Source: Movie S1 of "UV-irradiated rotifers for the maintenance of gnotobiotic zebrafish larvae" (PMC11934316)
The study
The authors look for a way to feed live prey to zebrafish larvae that carry only known bacteria. They treat rotifers (Brachionus plicatilis, small aquatic animals used as larval food) with UV-C light or antibiotics to lower the bacteria they bring, and check the condition of the rotifers and the effect on the fish's bacteria. Prey movement matters because larvae hunt by sight.

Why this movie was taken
It is the untreated control (no UV exposure) for a companion movie of rotifers after four UV cycles (each 30 min on, 30 min off). A rotifer suspension is filmed in a single brightfield view; there are no fluorescent markers, and rotifers appear dark on a light background. In the study's analysis, individual rotifers are tracked and counted as motile if their mean speed exceeds 50 µm/s. Filmed at 10 frames per second, about 6.5 µm per pixel in the original; printed clock 0.00 to 44.80 s; scale bar 1 mm.

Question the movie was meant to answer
Without UV treatment, which rotifers in the sample move, which do not, and how do they move?

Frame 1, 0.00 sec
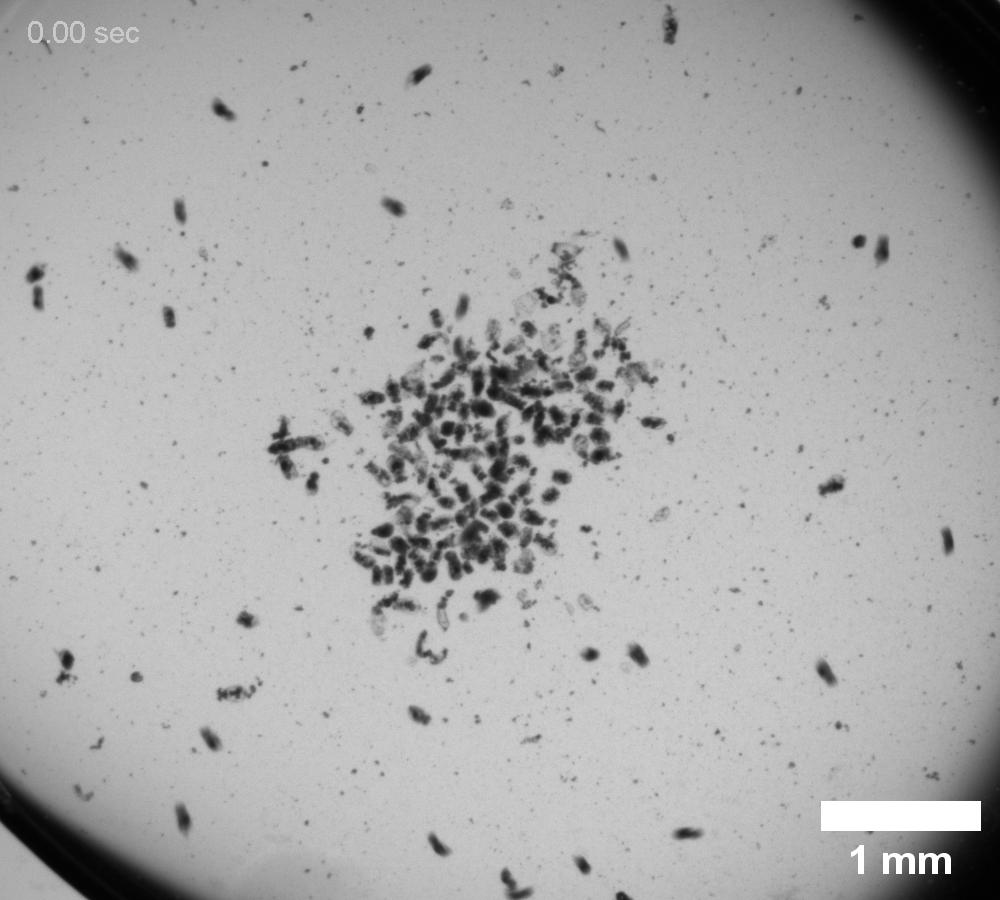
Each *Brachionus plicatilis* is a tiny animal with a body shell, the lorica, and a crown of cilia, the corona, at its head. In rotifers generally, the beating corona both pulls the animal through the water and sweeps food particles to the mouth, while a retractile foot with adhesive glands lets it steer or anchor. Swimming is therefore a quick readout of ciliary, muscular and nervous function, and it is also what makes a rotifer visible as prey to a fish larva. This untreated sample sets the baseline for judging UV damage.

At the start, the animals fall into two groups. A few dozen, roughly 150 µm long, are spread singly through the open water; many have soft outlines, which fits swimming during the exposure but could also mean they lie above the focal plane. Well over a hundred bodies are packed in a central heap with clumped debris. Some there are pale and see-through, probably empty loricae of dead animals, while others keep dense contents, such as gut and tissue. The heap probably formed as dead, weak or anchored animals settled and were gathered by water movement. Compact bodies may be contracted rotifers or eggs. One frame cannot show who is motile; displacement in later frames will.

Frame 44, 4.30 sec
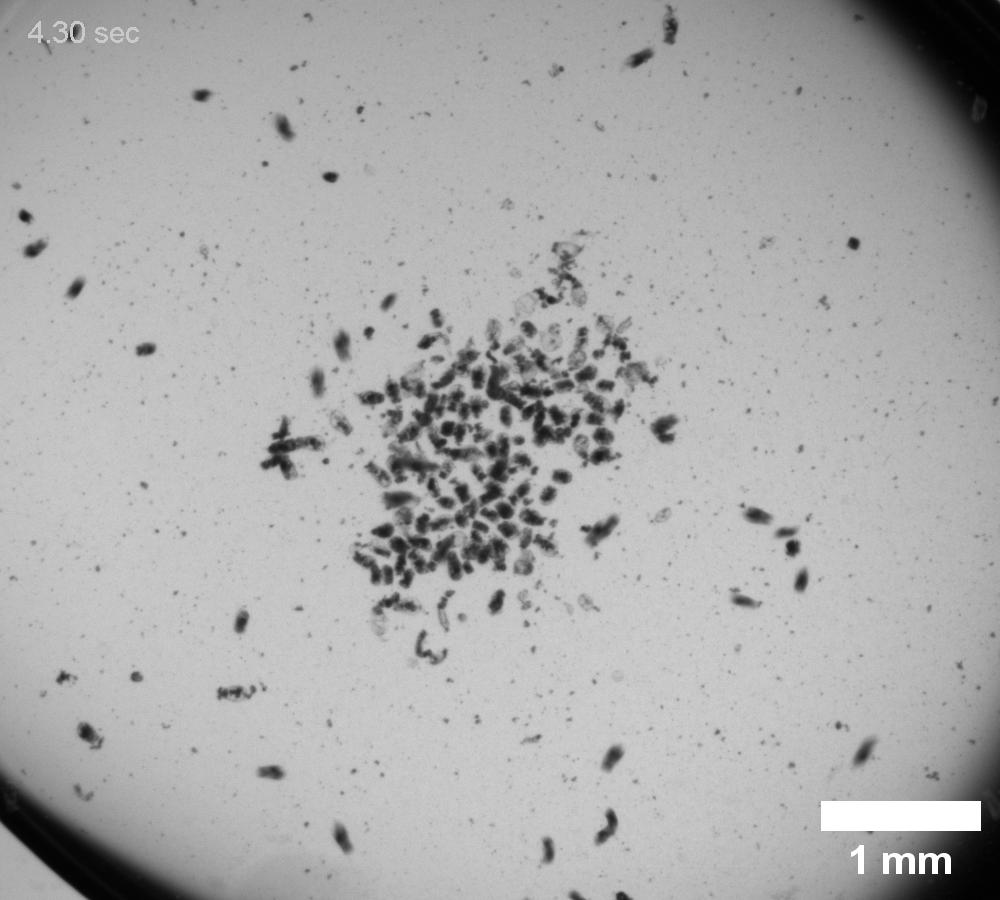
The dispersed rotifers are actively swimming under their own power, while nearly all of the heap stays put. Loose bodies relocate in different directions as neighbouring debris holds its place, so bulk water flow cannot explain the movement. Two animals followed between heap and well edge cover roughly 0.3 to 0.7 mm/s on bending paths, far above the 50 µm/s cutoff. The corona's cilia probably drive this, with turns from uneven beating or body and foot movements.

Not all behave alike. One lumpy animal to the heap's right averages only about 0.1 mm/s and slows, perhaps hampered by eggs or attached debris. Another at the heap's lower edge stays within a body length but turns steadily counterclockwise, more than half a turn in 4.3 s, so it is alive. One-sided ciliary thrust or a hold on the foot could each confine it. A compact body far to the right keeps its place yet turns clockwise about once every 3 s. A loose egg or a dead animal should not do that; a contracted, young or male rotifer is possible. One member in the heap's central gap also spins, so the heap is not wholly inert.

The pale loricae do not move, which fits empty shells. Blurred swimmers cross over the heap, so changes there need not mean its members are moving.

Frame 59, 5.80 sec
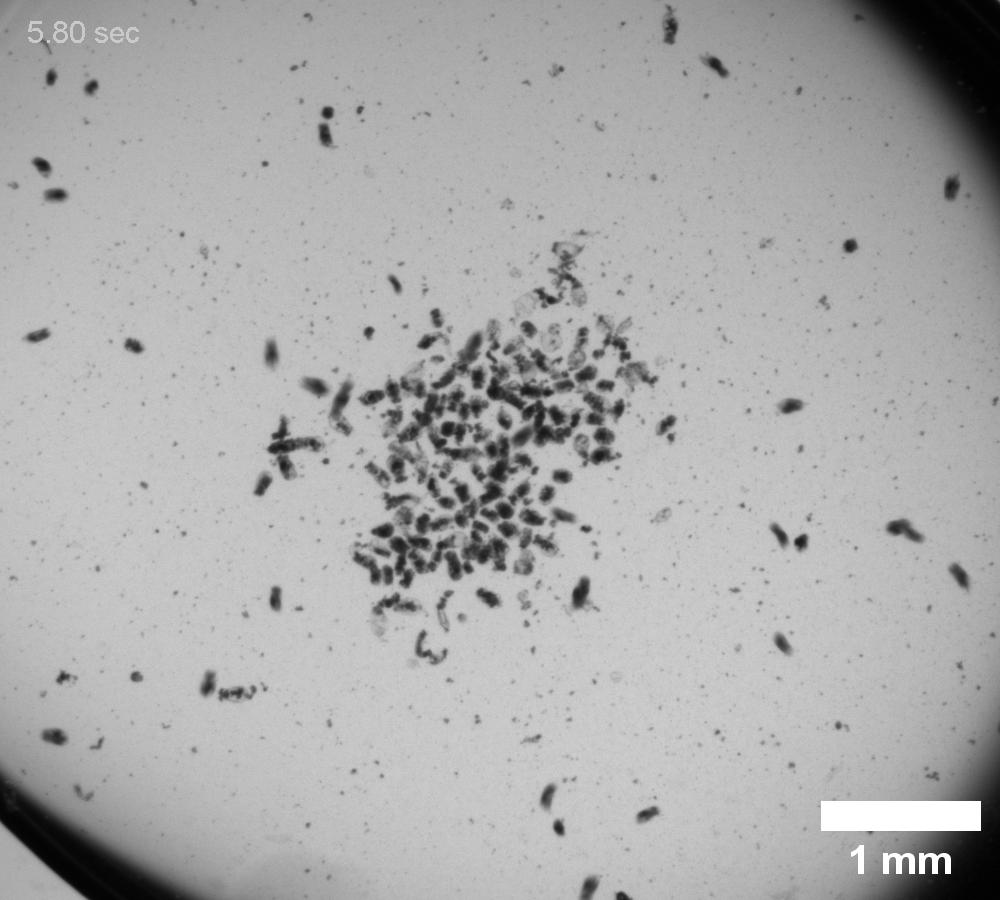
The free swimmers change course by pausing and reorienting, so speed in the plane of view varies within one animal. To the right of the heap, one rotifer advances at about 0.4 mm/s, almost stops for half a second while its outline turns compact, then leaves in a new direction at similar speed. A neighbour also becomes compact, reverses and picks up speed. Probably they pitch end-on and swim vertically for a moment, though brief contraction of corona and foot would look similar. Two others nearby hold about 0.5 to 0.6 mm/s, so the pauses are individual.

Compact shape is thus weak evidence for an egg, and lumpiness weak evidence for a burden: a lumpy body at the heap's right edge separates into a fast swimmer and one that stays, and another lower down covers about 0.4 mm.

The heap keeps its arrangement. The animal at its lower edge continues the same counterclockwise turn, about a fifth of a turn in 1.5 s, without leaving. Steady one-way turning fits lopsided thrust as well as it fits a tether.

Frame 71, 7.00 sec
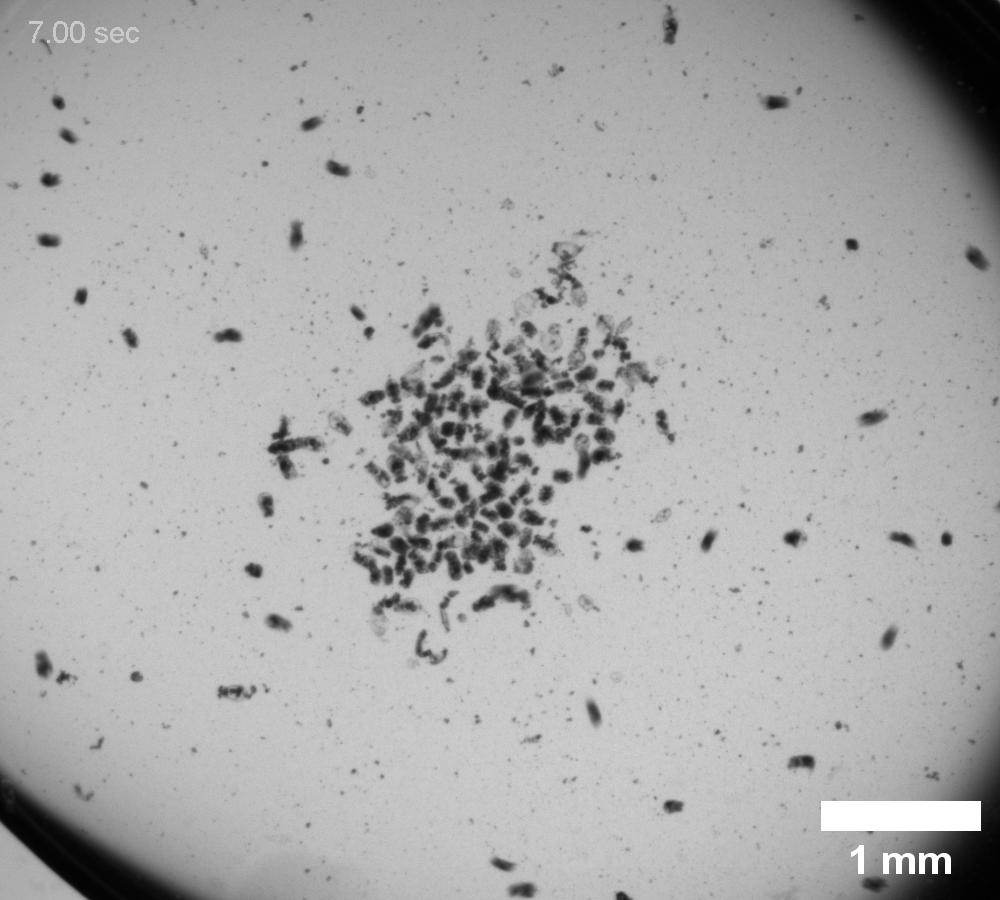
Swimmers glide past settled rotifers and debris without shifting them, so they probably travel in water above the bottom. Three leave the heap's left side on separate headings at about 0.5 to 0.6 mm/s; one uncovers a pale lorica that stays exactly where it was. Another runs along the heap's lower edge at about 0.4 mm/s, leaves a second lorica in place, and ends up overlapping the animal that turns on its spot there. Apparent contact is therefore no proof of attachment, and such overlaps could briefly confuse tracking.

Speed still differs among live animals. Just below the cross-shaped cluster left of the heap, one swims at only about 0.1 mm/s while turning, yet exceeds the cutoff. It had passed along the cluster's underside moments before, so it is curving round, not drifting past. In the upper left, a round body lengthens and moves off, which supports end-on pitching or contraction rather than an egg. The round body far to the right stays put but keeps turning clockwise, so it too is probably a live animal, not an egg or a corpse.

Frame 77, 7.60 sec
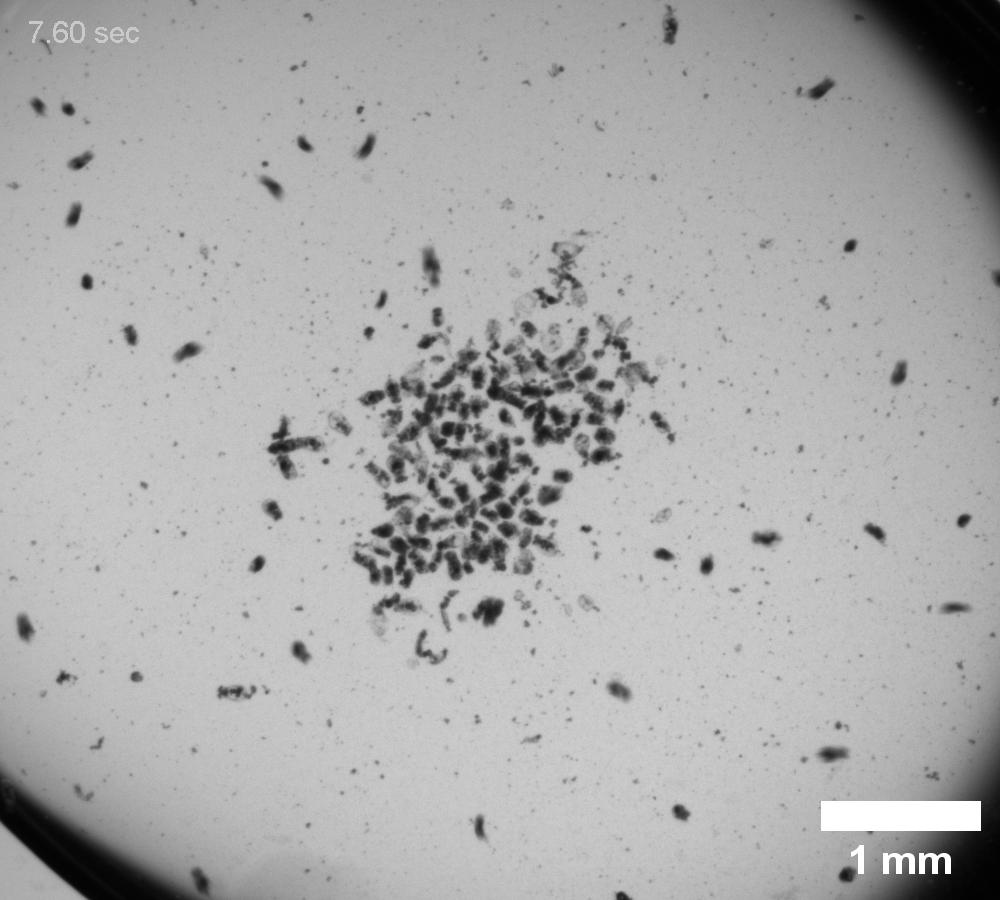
The free swimmers turn in two ways here: some steer without stopping, others brake first. Below and to the right of the heap, one sweeps round a tight arc through well over 90° in 0.6 s while holding about 0.5 mm/s, probably by uneven ciliary beating or bending of body and foot. Farther toward the well edge, a lumpy animal stalls for about 0.3 s, becomes compact, then lengthens and leaves at about 0.6 to 0.7 mm/s. That supports the earlier pause-and-reorient pattern, though pitching and contraction still look alike.

An elongated mass at the heap's upper left proves to be a swimmer, which departs at about 0.5 mm/s and leaves a settled body behind. The animal turning below the heap is now overlapped by its visitor, so its hold on the spot cannot be judged.

Left of the heap, one soft-outlined rotifer hovers at roughly 0.04 mm/s; it covered about 0.06 mm/s over the first four seconds, so a live animal can slip below the cutoff, which is why mean speed matters.

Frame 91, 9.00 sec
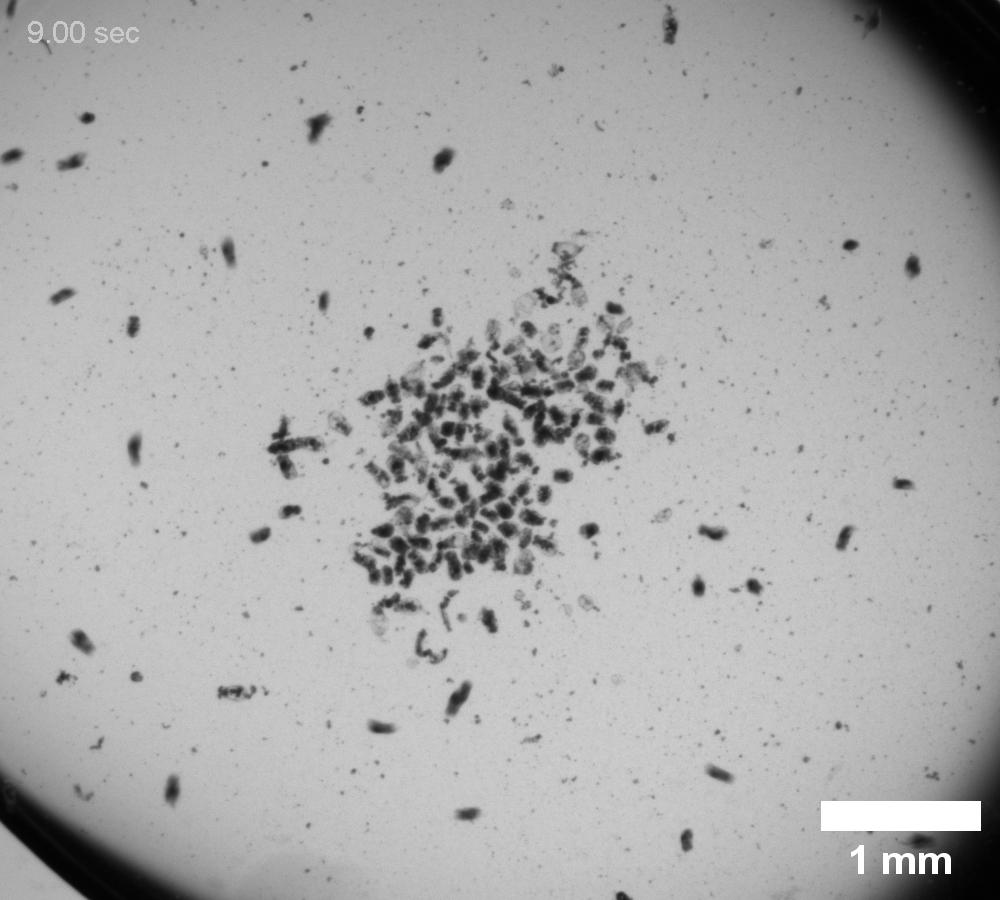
Some rotifers that stay in place are alive: they turn without travelling. The animal below the heap is separate again after its visitor leaves at about 0.4 mm/s, and it is still turning counterclockwise at roughly 50° per second. A lumpy body just right of the heap turns the same way, from oblique to nearly level, while the round body far to the right turns clockwise. Opposite senses and steady rates argue against a shared eddy and for each animal's own cilia. Whether a foot hold or one-sided thrust confines them is open; in rotifers exposed to a toxicant, swimming in small repeated circles has been linked to failing motility [PMC12473341]. A speed cutoff could thus class live animals as non-motile.

Free swimmers continue at up to 0.6 mm/s. Near the lower well edge, one slows, becomes compact, then lengthens and leaves the opposite way, again by pitching or contracting. Two swimmers above the heap converge and overlap; contact and crossing at different depths look alike here.

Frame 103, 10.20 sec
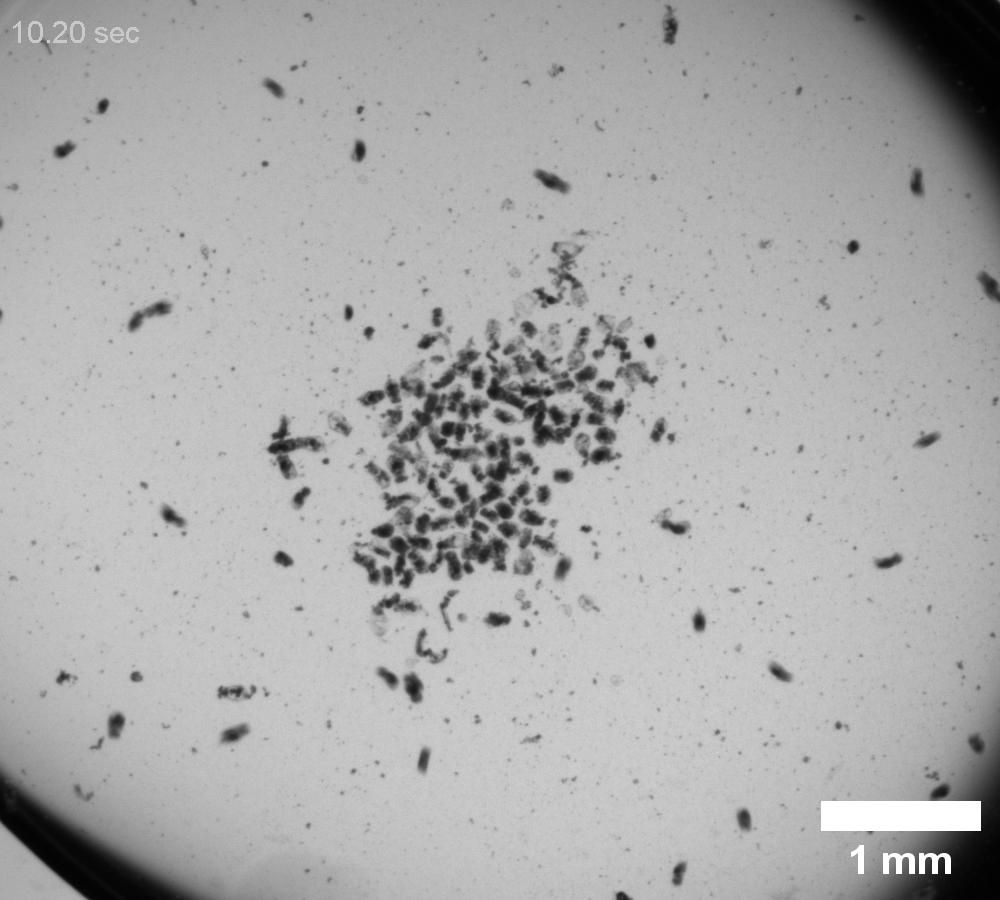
The free swimmers meet but do not stick together. The overlapping pair above the heap separates within about 0.2 s: one hovers, compact, before leaving at about 0.4 mm/s, while the other arcs away. Below the heap, two swimmers converge, touch or overlap, and both curve toward the heap without stopping before a gap opens. Contact or disturbed water may have prompted these turns, but free swimmers turn like this alone too, so chance crossing remains possible.

Lack of travel can also be temporary. To the heap's lower right, a compact animal hovers over a debris speck for about half a second, then lengthens and leaves at up to 0.6 mm/s, uncovering the speck. Another body departs from the heap's upper right edge.

The animal below the heap turns on to nearly level, while the body just right of the heap turns past level to steeper. Both keep their counterclockwise sense and their places; such regular one-way turning favours live animals driving themselves in circles over passive settling.

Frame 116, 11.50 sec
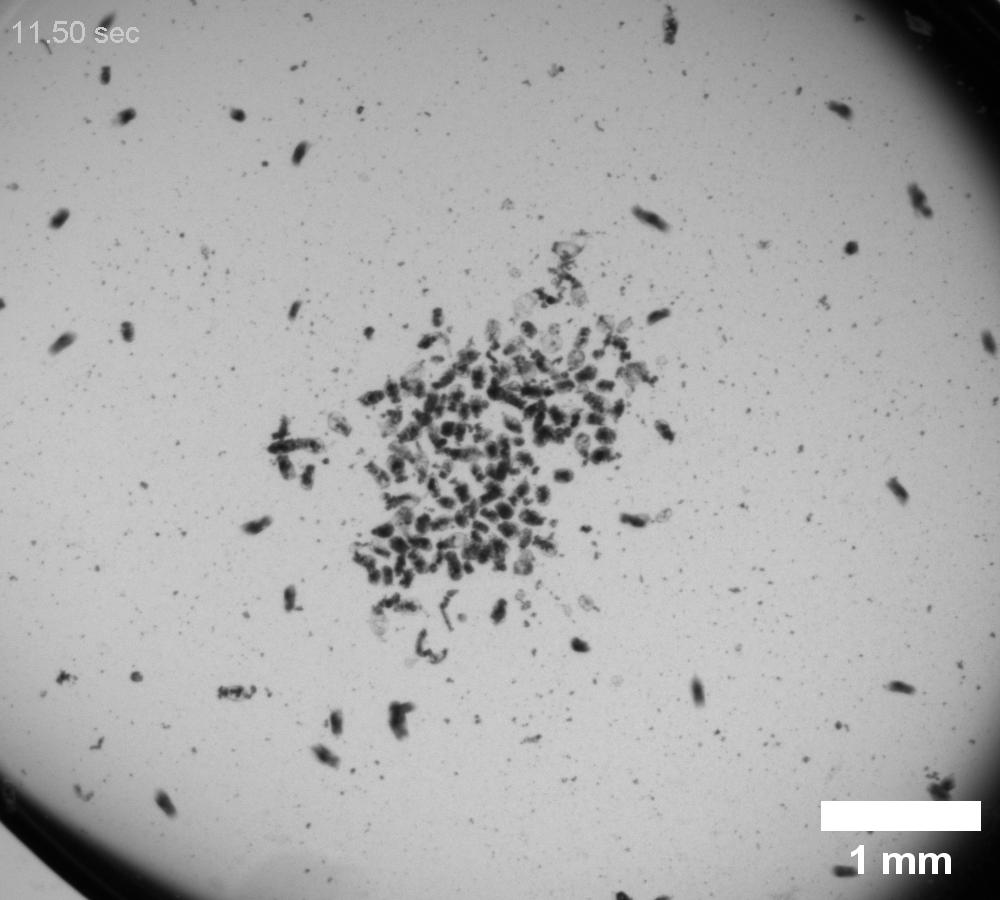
The free swimmers keep steering in continuous arcs, so the pair's turn toward the heap was brief. Just below it, both bend through more than 90° and head away at about 0.3 to 0.4 mm/s, while their gap widens. A third animal arcs the opposite way at nearly 0.5 mm/s and debris stays put, so each is probably steering by ciliary beat or body bending, not riding one eddy. Another swimmer turns into one of the pair and overlaps it; contact is unproven.

Left of the heap, contact does look real. A fast swimmer meets the slow, soft-outlined rotifer, which is pushed back about 0.1 mm against its own heading and swung upright within 0.8 s; the swimmer then leaves at about 0.55 mm/s. Right of the heap, a slower swimmer, near 0.2 mm/s, uncovers a motionless pale lorica. It is the lumpy animal that had stalled farther right, and it stays lumpy after clearing the shell, so overlap does not explain its outline; eggs or attached debris might.

The animal below the heap turns on from level to steep without leaving, in the same sense as before.

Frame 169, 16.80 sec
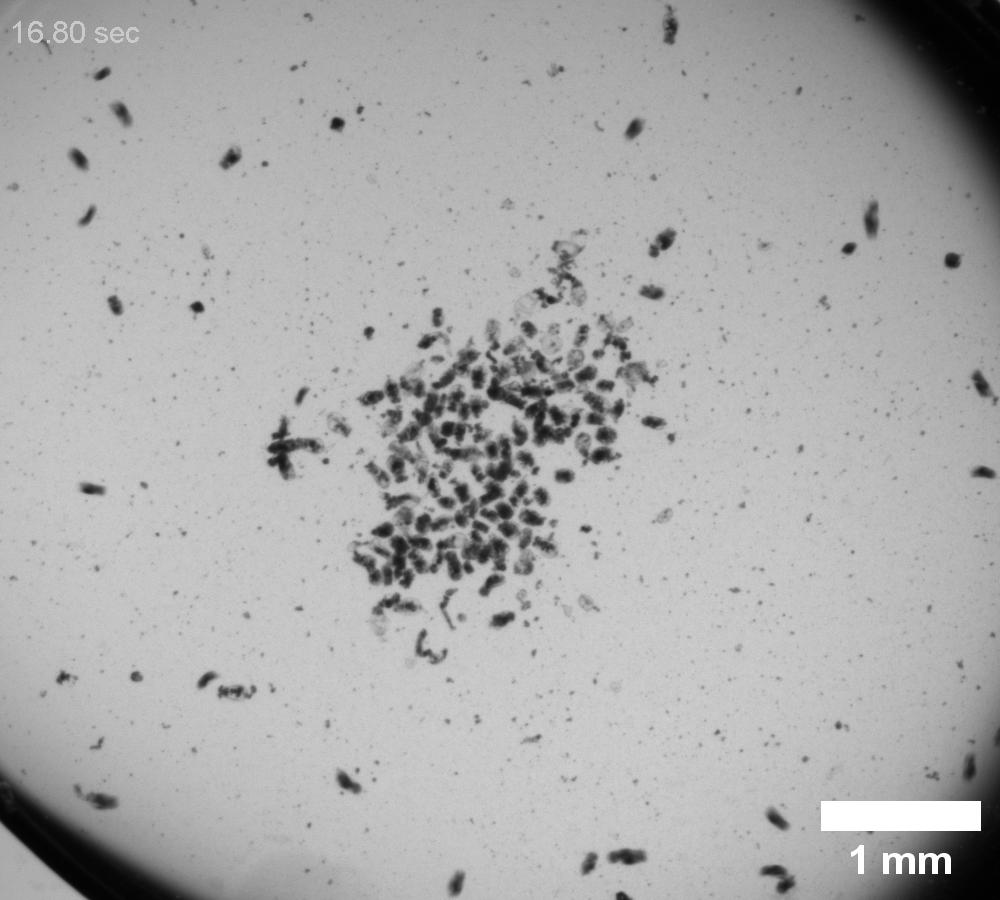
The rotifers show a range of sustained speeds, not simply swimming or stillness. One swims up to the underside of the cross-shaped cluster at 0.5 to 0.6 mm/s, brakes to little over 0.1 mm/s for an instant as it turns compact, then speeds up again along a wide arc: a pause to reorient, not a release from the clump. A slower neighbour beside the cluster curves up against its underside at about 0.05 mm/s and merges with its outline. The slow, lumpy swimmer right of the heap keeps near 0.2 mm/s, crosses the heap's lower corner and emerges below, so passing over settled bodies does not trap it.

Upper left of the heap, a soft-outlined rotifer creeps only about 0.18 mm in 5.3 s, near 0.03 mm/s. Live animals may therefore stay below the cutoff for seconds, not just dip briefly as I suggested; the steady heading makes drift unlikely, though vertical swimming could contribute.

The animal below the heap makes most of a full counterclockwise turn, at 55 to 60° per second, on a loop under 0.1 mm wide. In the heap's central gap, a small tailed body spins once in about 2.6 s. The far-right round body also keeps turning without travelling.

